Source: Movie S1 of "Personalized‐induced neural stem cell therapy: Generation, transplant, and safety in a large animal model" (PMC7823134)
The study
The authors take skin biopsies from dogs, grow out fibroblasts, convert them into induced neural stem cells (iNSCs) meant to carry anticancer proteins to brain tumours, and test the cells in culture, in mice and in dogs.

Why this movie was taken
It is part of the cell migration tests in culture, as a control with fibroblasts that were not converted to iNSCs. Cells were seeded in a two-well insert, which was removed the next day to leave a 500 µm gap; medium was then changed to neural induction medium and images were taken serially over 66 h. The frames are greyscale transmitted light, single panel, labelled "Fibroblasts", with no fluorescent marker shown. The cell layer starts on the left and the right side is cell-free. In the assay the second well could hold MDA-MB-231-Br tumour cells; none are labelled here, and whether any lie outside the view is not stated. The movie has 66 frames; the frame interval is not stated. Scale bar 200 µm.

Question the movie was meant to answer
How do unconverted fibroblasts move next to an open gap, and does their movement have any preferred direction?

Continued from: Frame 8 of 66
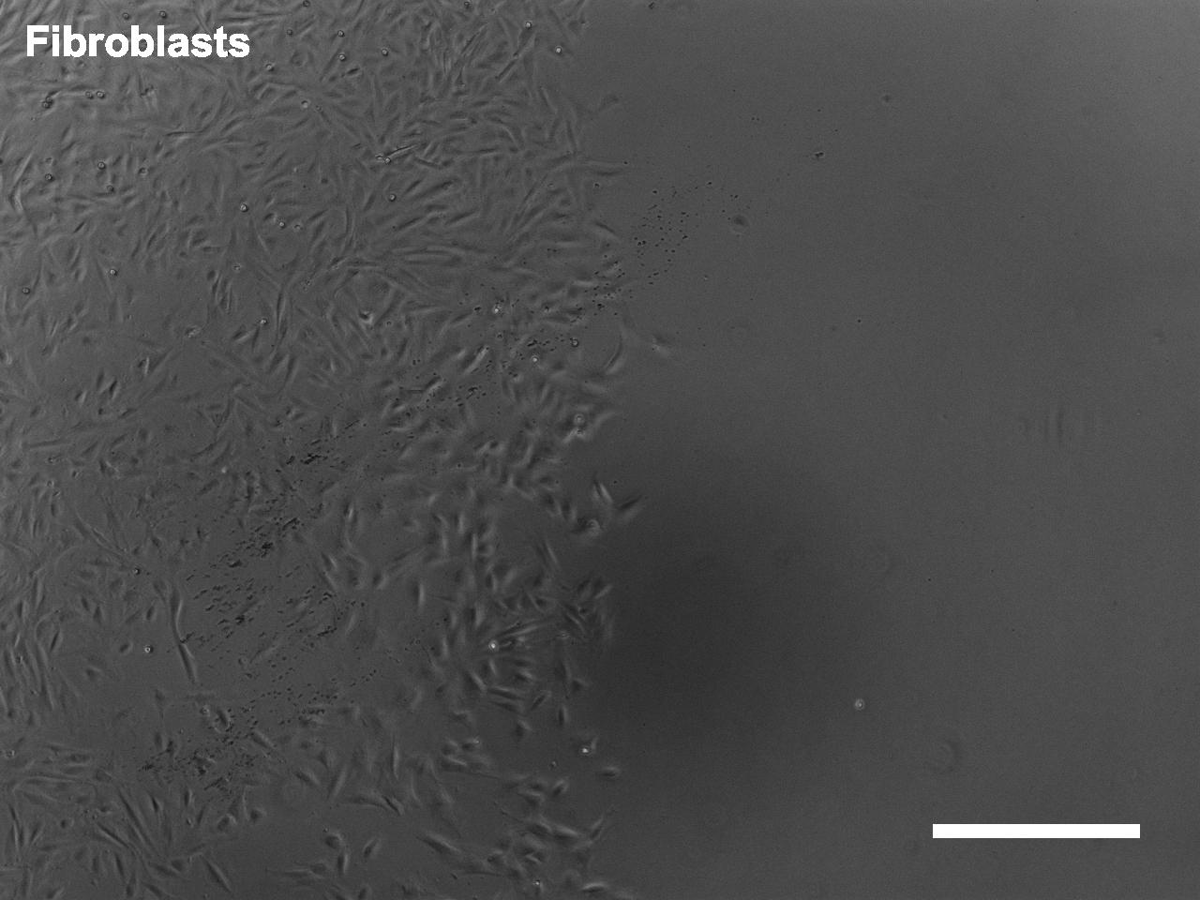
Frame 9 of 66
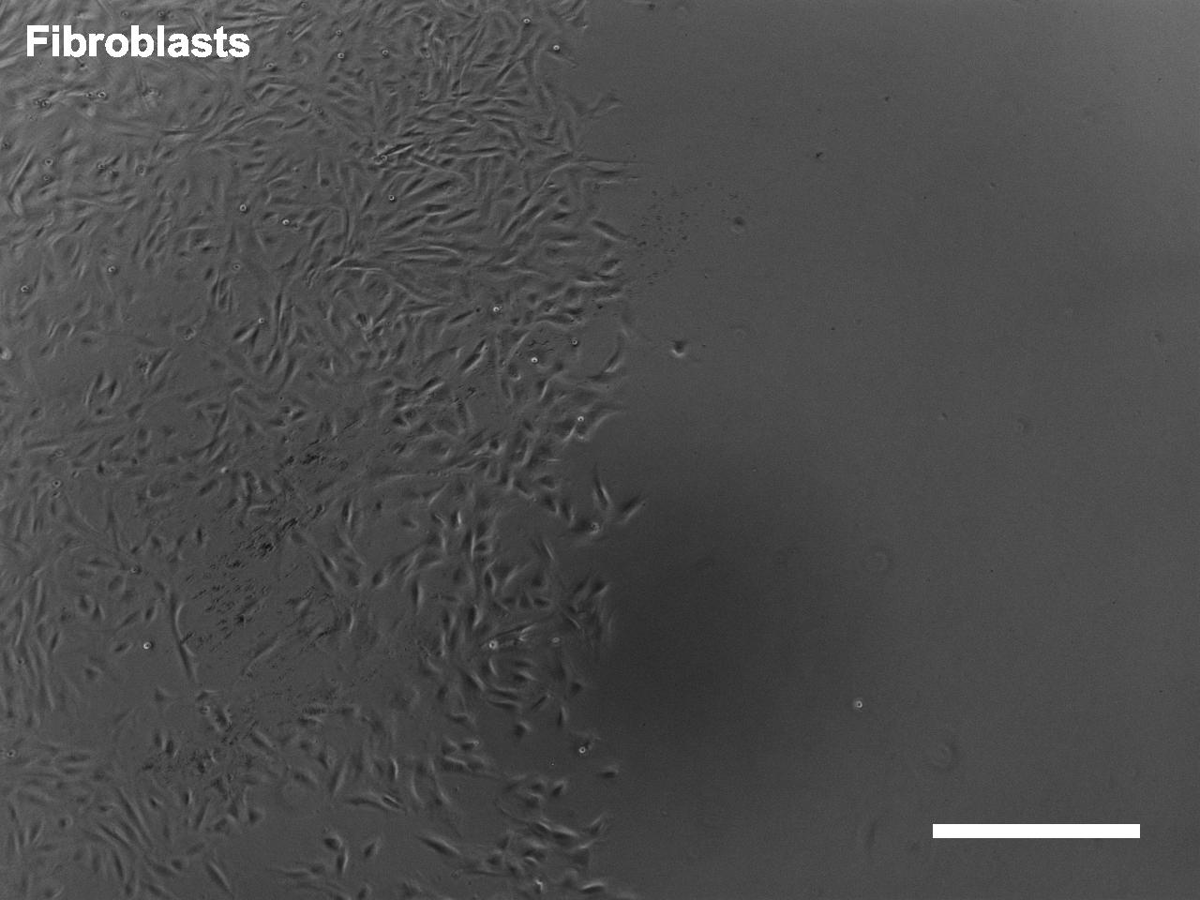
The cell lying just ahead of the mid-front has made the clearest outward displacement so far. Its compact, bright-edged body now sits roughly 20 µm farther into the gap, where a flatter, more drawn-out profile lay before. A fibroblast that releases its rear adhesions can recoil toward its leading end and shorten, so this may be a crawling step finished by actomyosin contraction. Rounding for mitosis or partial detachment could look similar; renewed spreading with further advance would favour crawling.

The rest of the front has not followed. The paired spindles at the edge below it hold position, as does the long-process spindle inside the layer, so this is one cell's behaviour, not collective advance. The bright, rounded cell in the denser layer is no longer distinct, consistent with re-spreading, but two daughters cannot be resolved. Fibroblasts in the sparse interior look sharper while the specks fade, which points to a focus change rather than new cells.

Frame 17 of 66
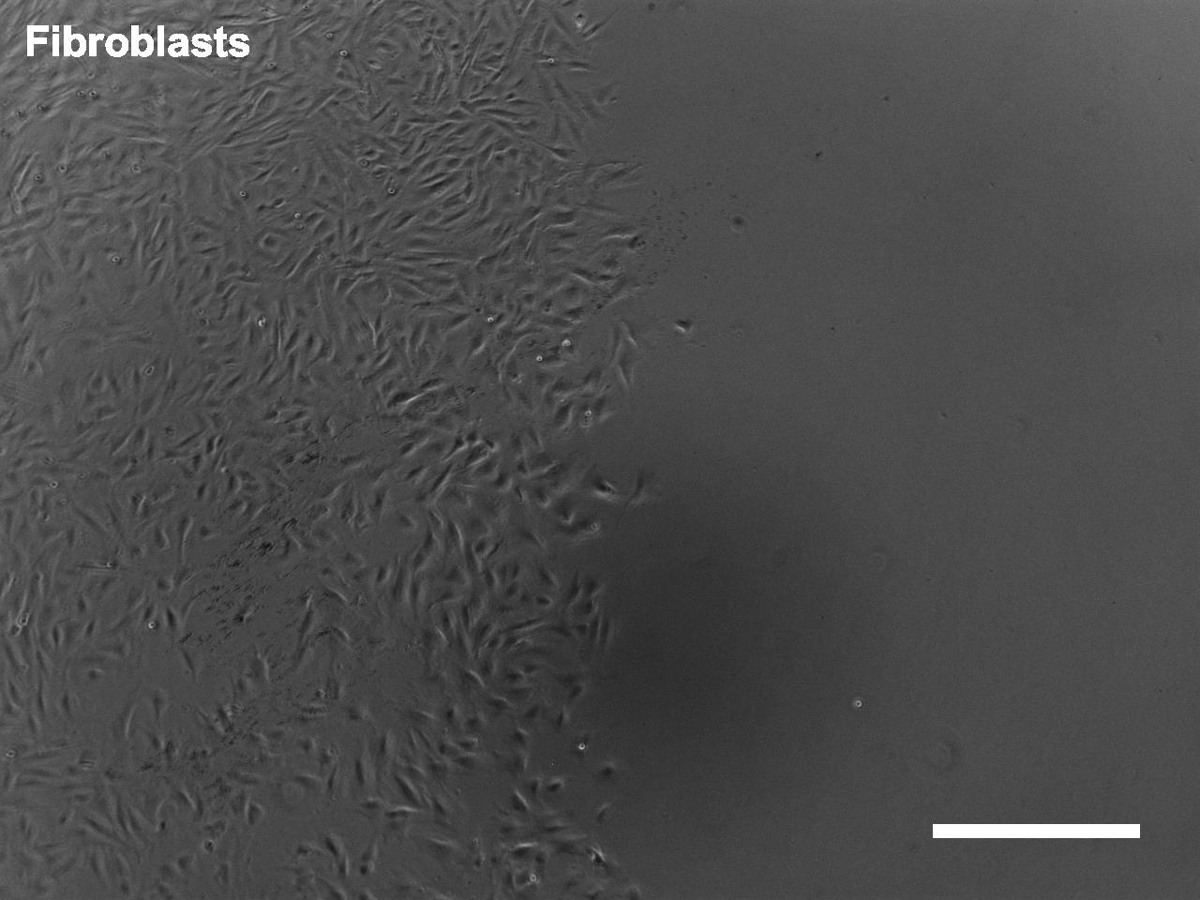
The fibroblasts are now clearly motile, but they rearrange more within the layer than they advance. If frames are evenly spaced, about 8 h have passed, yet most of the front has gained at most 10–25 µm and the cluster below mid-front almost nothing. Meanwhile, spindles have moved into the bare pocket just behind the front, and the long-process spindle is no longer recognisable in its old place. This is what contact-limited crawling would produce: cells protrude into any nearby free space, whether inside the layer or in the gap.

The scout cell weakens the idea of persistent outward crawling. It first went another 15 µm or so outward, then fell back about 25 µm and came out again, ending about 20 µm along the front with little net outward gain. The paired edge spindles held their angles, then, late in the interval, one swung to point into the gap, probably by rebuilding its leading protrusion.

Rounded cells appear briefly at scattered sites. One in the sparse interior re-spread as a single spindle within about an hour, so rounding here is not a reliable sign of division, and how much proliferation helps fill the pockets is unclear.

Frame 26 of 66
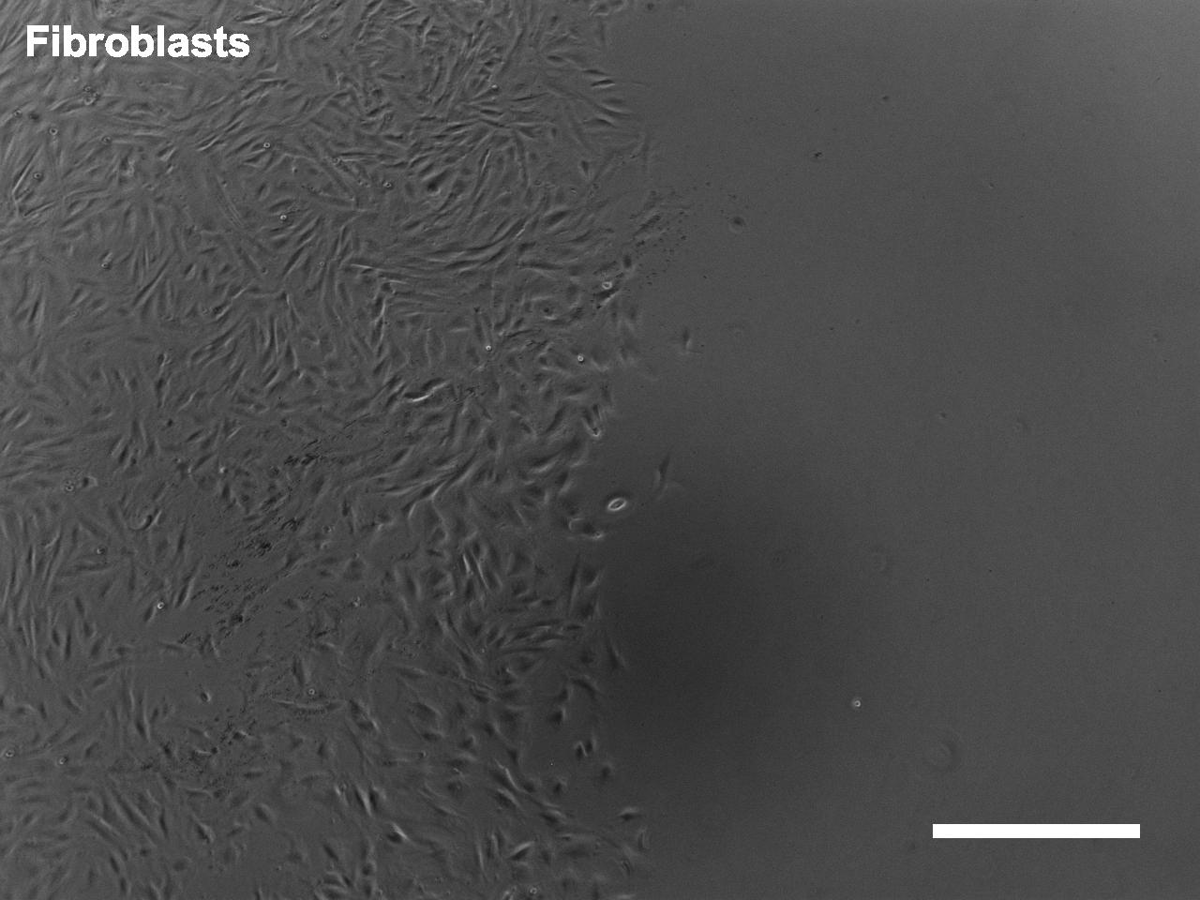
The fibroblasts keep crawling slowly, mostly as individuals, with only uneven gain into the gap. The denser part of the front has moved out roughly 20–25 µm; at the far sparse end single cells have crawled out about 40–45 µm within about five frames, then stalled, while the cluster below mid-front has barely changed. Of the paired edge spindles, one has crept outward about 15–25 µm and is now a branched cell separate from the layer. Competing protrusions probably pull it in several directions. The scout cell just wanders near its old position, so open space alone does not ensure persistent outward movement.

The other paired spindle rounded late and remains a bright-rimmed oval across neighbouring frames, perhaps in mitosis, although partial detachment is possible. Near the sparse edge, a small refractile body that had sat beside a thin cell since the first frame swells and flattens, leaving two small bodies side by side. Its neighbour was already there, so this looks more like one loosely attached cell re-spreading than a division.

Behind the front, spindles form longer, curved streams and fill most of the bare pockets, as expected when elongated cells align on contact.

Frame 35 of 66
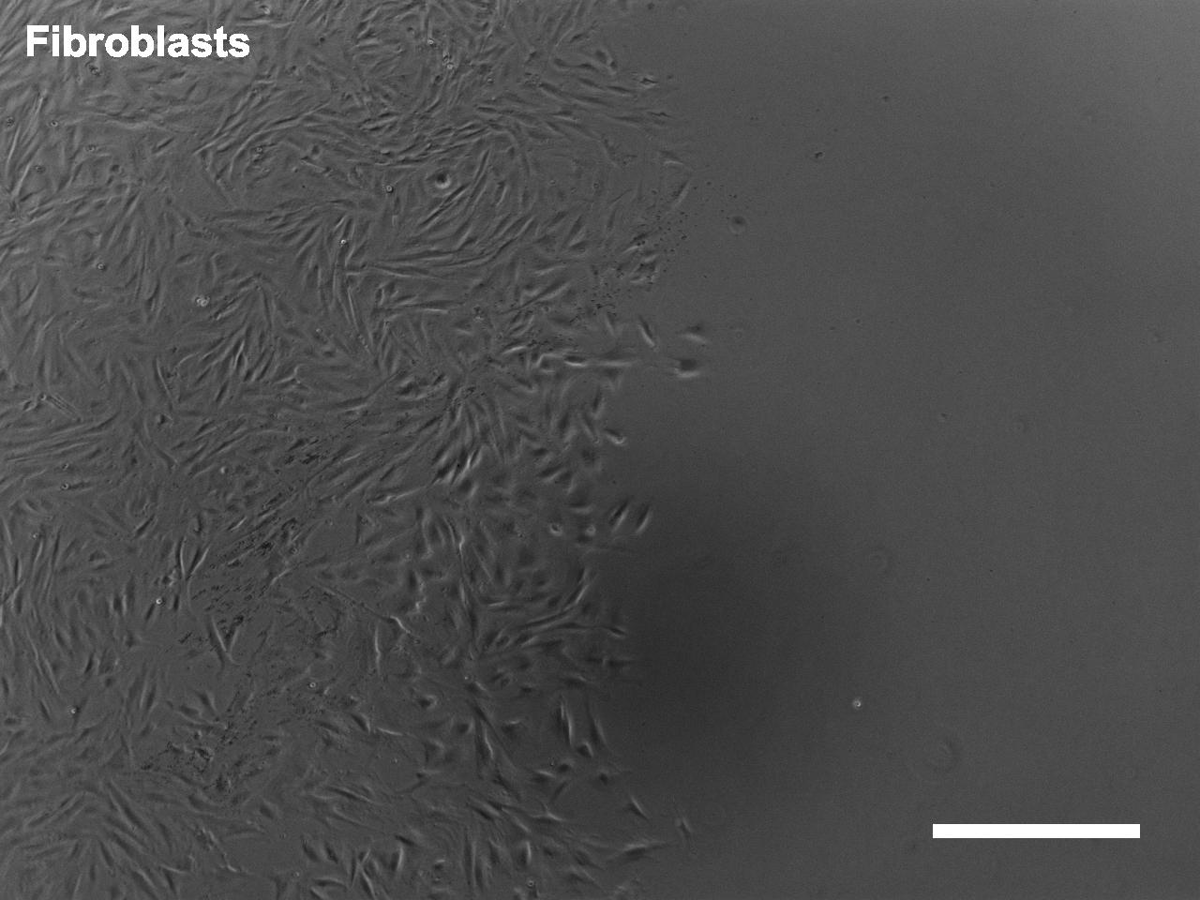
The fibroblasts still spread slowly as a layer, but one cell now makes a sustained run out of it. Over about 9 h, if frames are evenly spaced, the denser front gained only about 15–20 µm and one cell at the sparse end led by about 40 µm, while the cluster below mid-front barely moved. At the mid-front, a spindle stretched out from the edge, pulled away from the cell behind it and shortened into a compact body beside the scout, moving about 45–50 µm in some six frames. That order fits protrusion, new adhesion and then rear release, and it shows the scout's new companion came from the layer rather than by division.

Elsewhere direction did not last. The branched cell that had separated lost its side processes and crept back about 20 µm while sliding along the edge, so its earlier step was probably random repolarisation. It now lies parallel to its former partner. That partner lengthened from its rounded state into one spindle with no resolved second daughter, so this was temporary rounding. The scout itself stayed near its old place and briefly became compact.

Behind the edge, aligned streams have reorganised, and thin branched cells span the former sparse pockets.

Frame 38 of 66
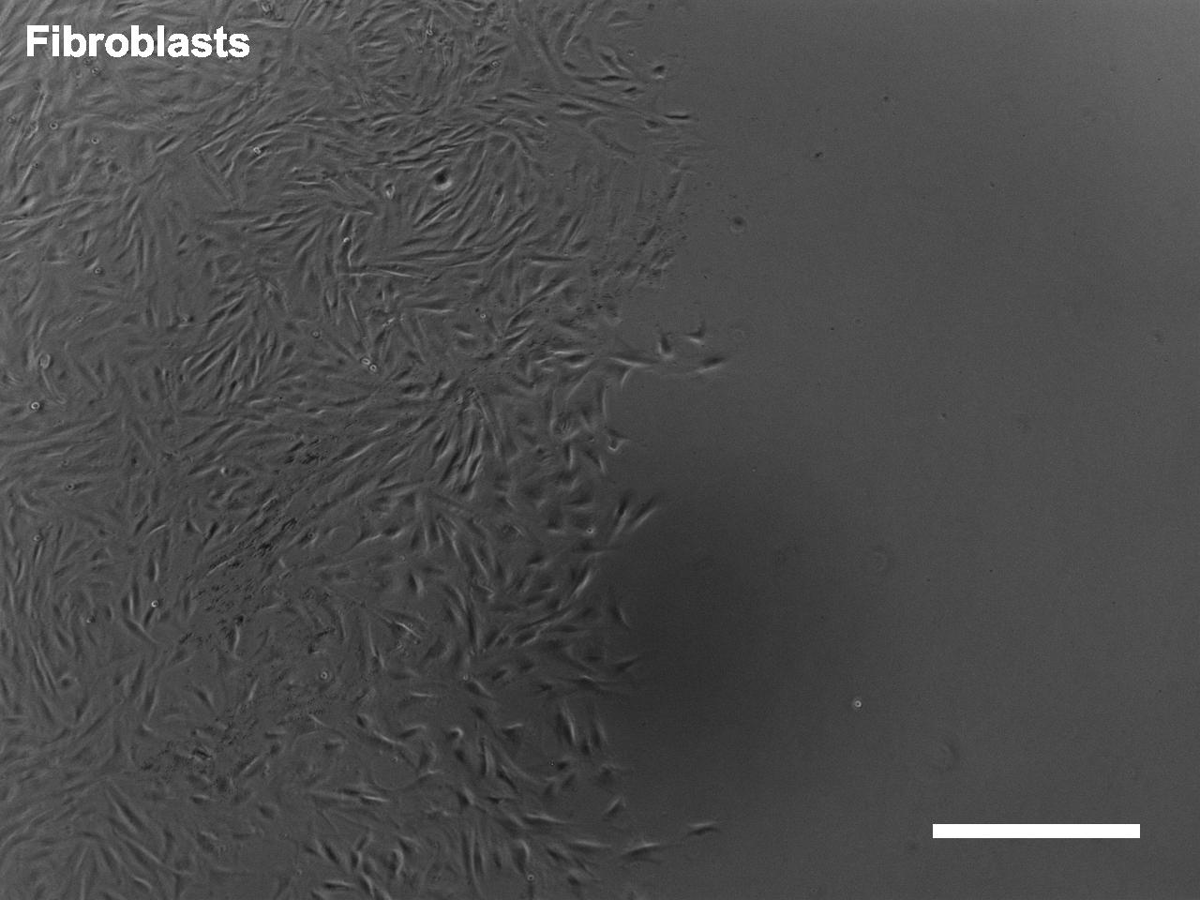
Several edge fibroblasts turn and stretch toward the open substrate within this short interval, so outward polarity is for now more common among them. Of the cells around the scout, the lower one changes from a compact body into a long spindle and gains about 20–25 µm, roughly 7–8 µm/h if frames are evenly spaced. This is the cell that had just pulled out of the layer, so its outward run is being kept up. The lone cell at the sparse end also lengthens outward, by about 15–20 µm. These shapes fit a dominant leading protrusion pulling against a rear that is still attached, though other cells' excursions reversed and only this one has so far shown persistence.

The two neighbouring spindles tilt together from steep to oblique, their tips moving about 10–15 µm outward while their bodies scarcely advance. Contact alignment probably keeps them parallel as their leading ends extend. The cluster between them and the scout hardly moves.

Deep in the layer, two small bright-rimmed bodies appear side by side in the last frame, probably new daughters, although floating debris is possible.

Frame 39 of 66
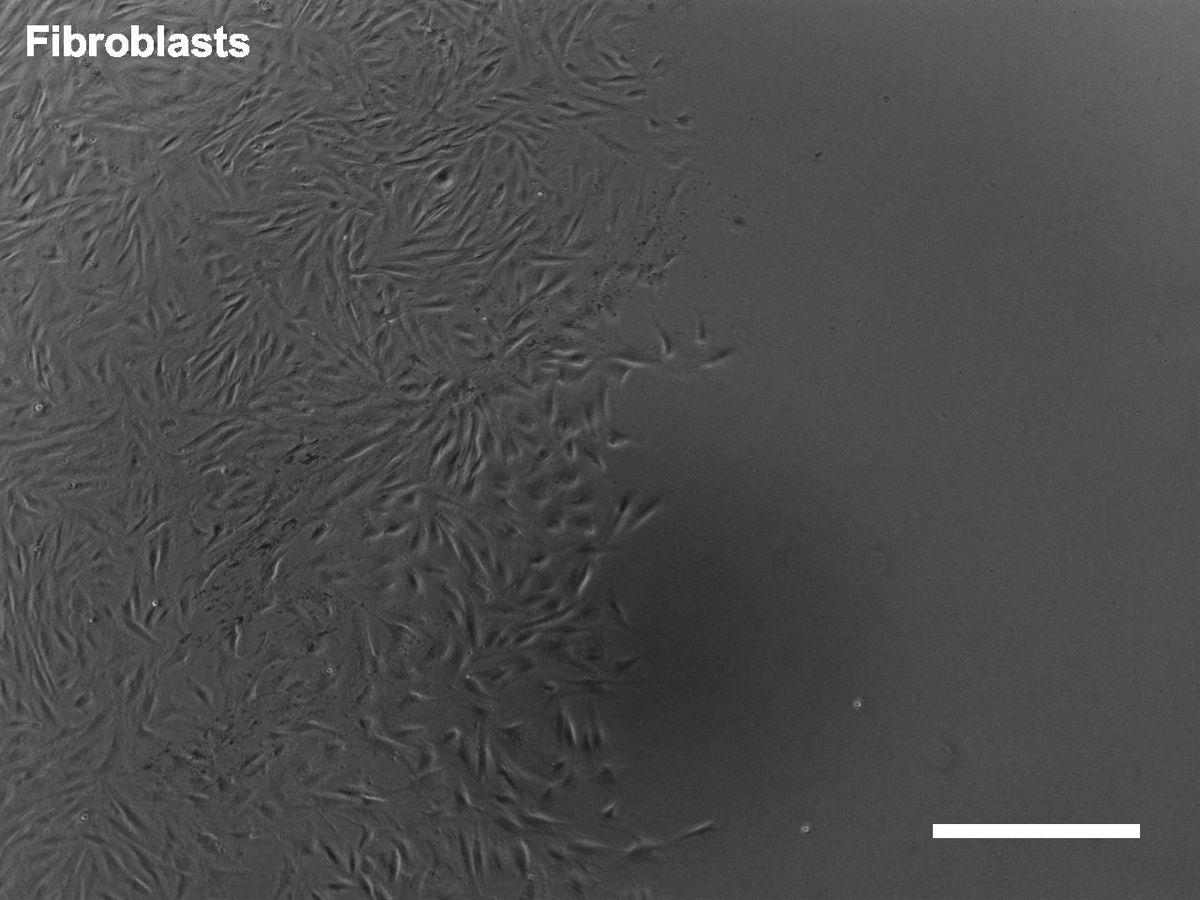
The fibroblasts' outward turn continues in one cell and stalls in most others. The lower spindle beside the scout stays elongated and moves its body and tip about 8–10 µm farther out in this single step, the same pace as before, so its polarity persists. The scout above it has turned to lie along the front. The two tilted spindles keep their oblique angle with little body movement. At the sparse end, the lone cell makes no clear gain: its tip stays put while a thin process reaches back toward the layer. Probably its rear adhesions hold, or it touches the cell behind, so its polarity has not become net translocation. A compact edge cell above the paired spindles points a short process into the gap, another local and possibly temporary polarisation.

The two bright-rimmed bodies deep in the layer are gone, with no clear pair of spreading daughters in their place. A similar body has appeared over the cell-free substrate, so I now favour floating cells or debris over the division suggested earlier, although rapid re-spreading is not excluded.

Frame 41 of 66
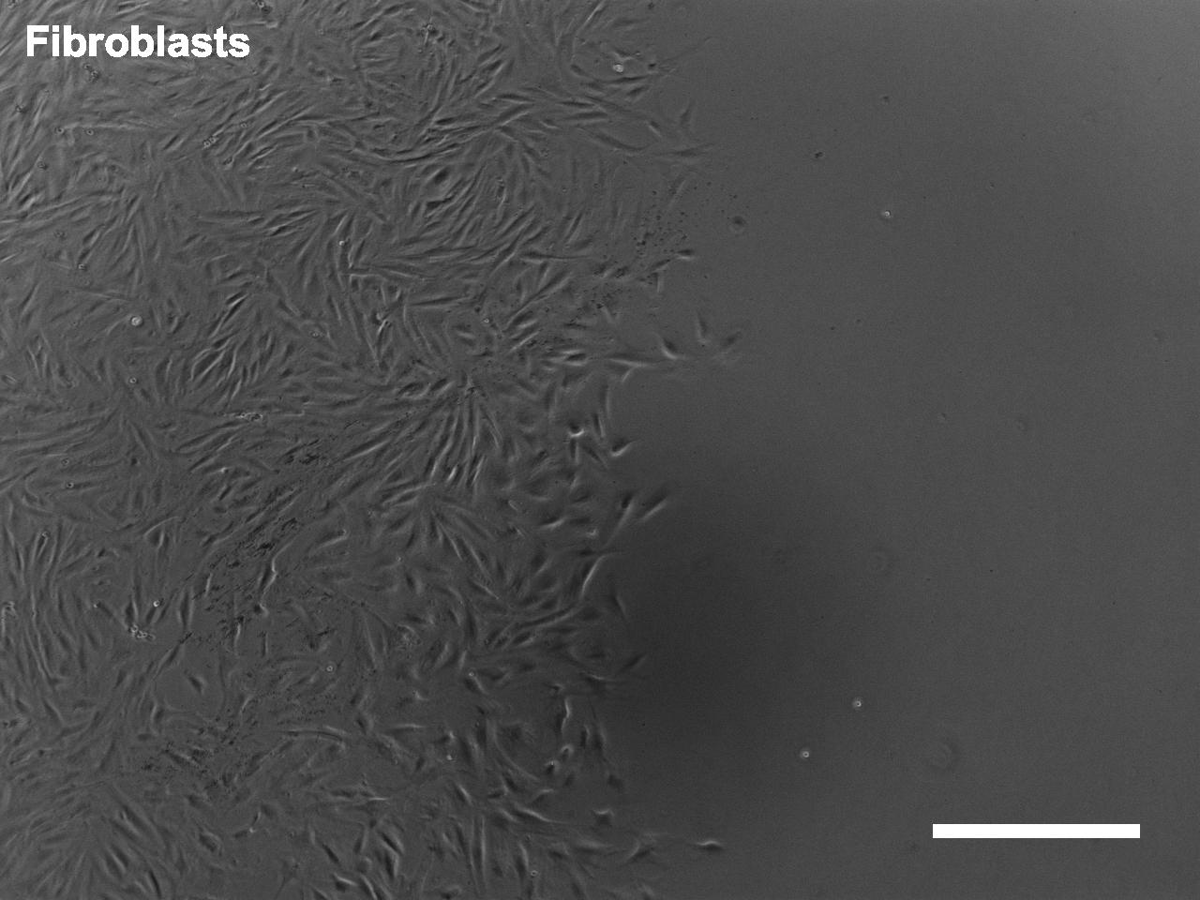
One fibroblast just behind the sparse part of the front has probably divided. Where one of several parallel spindles lay, a bright, two-lobed body appeared for one frame, the shape expected as daughters pinch apart. One frame later it is gone and two small, compact cells lie just below. One of these was there before, so only one candidate daughter is resolved and the division is likely but not shown. Another cell, behind the mid-front, has turned compact and bright but could be contracting, entering mitosis or loosening.

The lone cell at the sparse end stayed stretched, then shortened abruptly around its outer end while swinging about 15–20 µm along the front. Its rear adhesions probably gave way, letting actomyosin draw the body toward the tip; the tip itself gained little. The lower cell beside the scout shortens the same way at the end of its run: its tip gains only about 5 µm while its body catches up by about 10–15 µm. The paired spindles advance their tips by only about 5 µm. Outward polarity thus carries single cells forward but is not shared along the front.

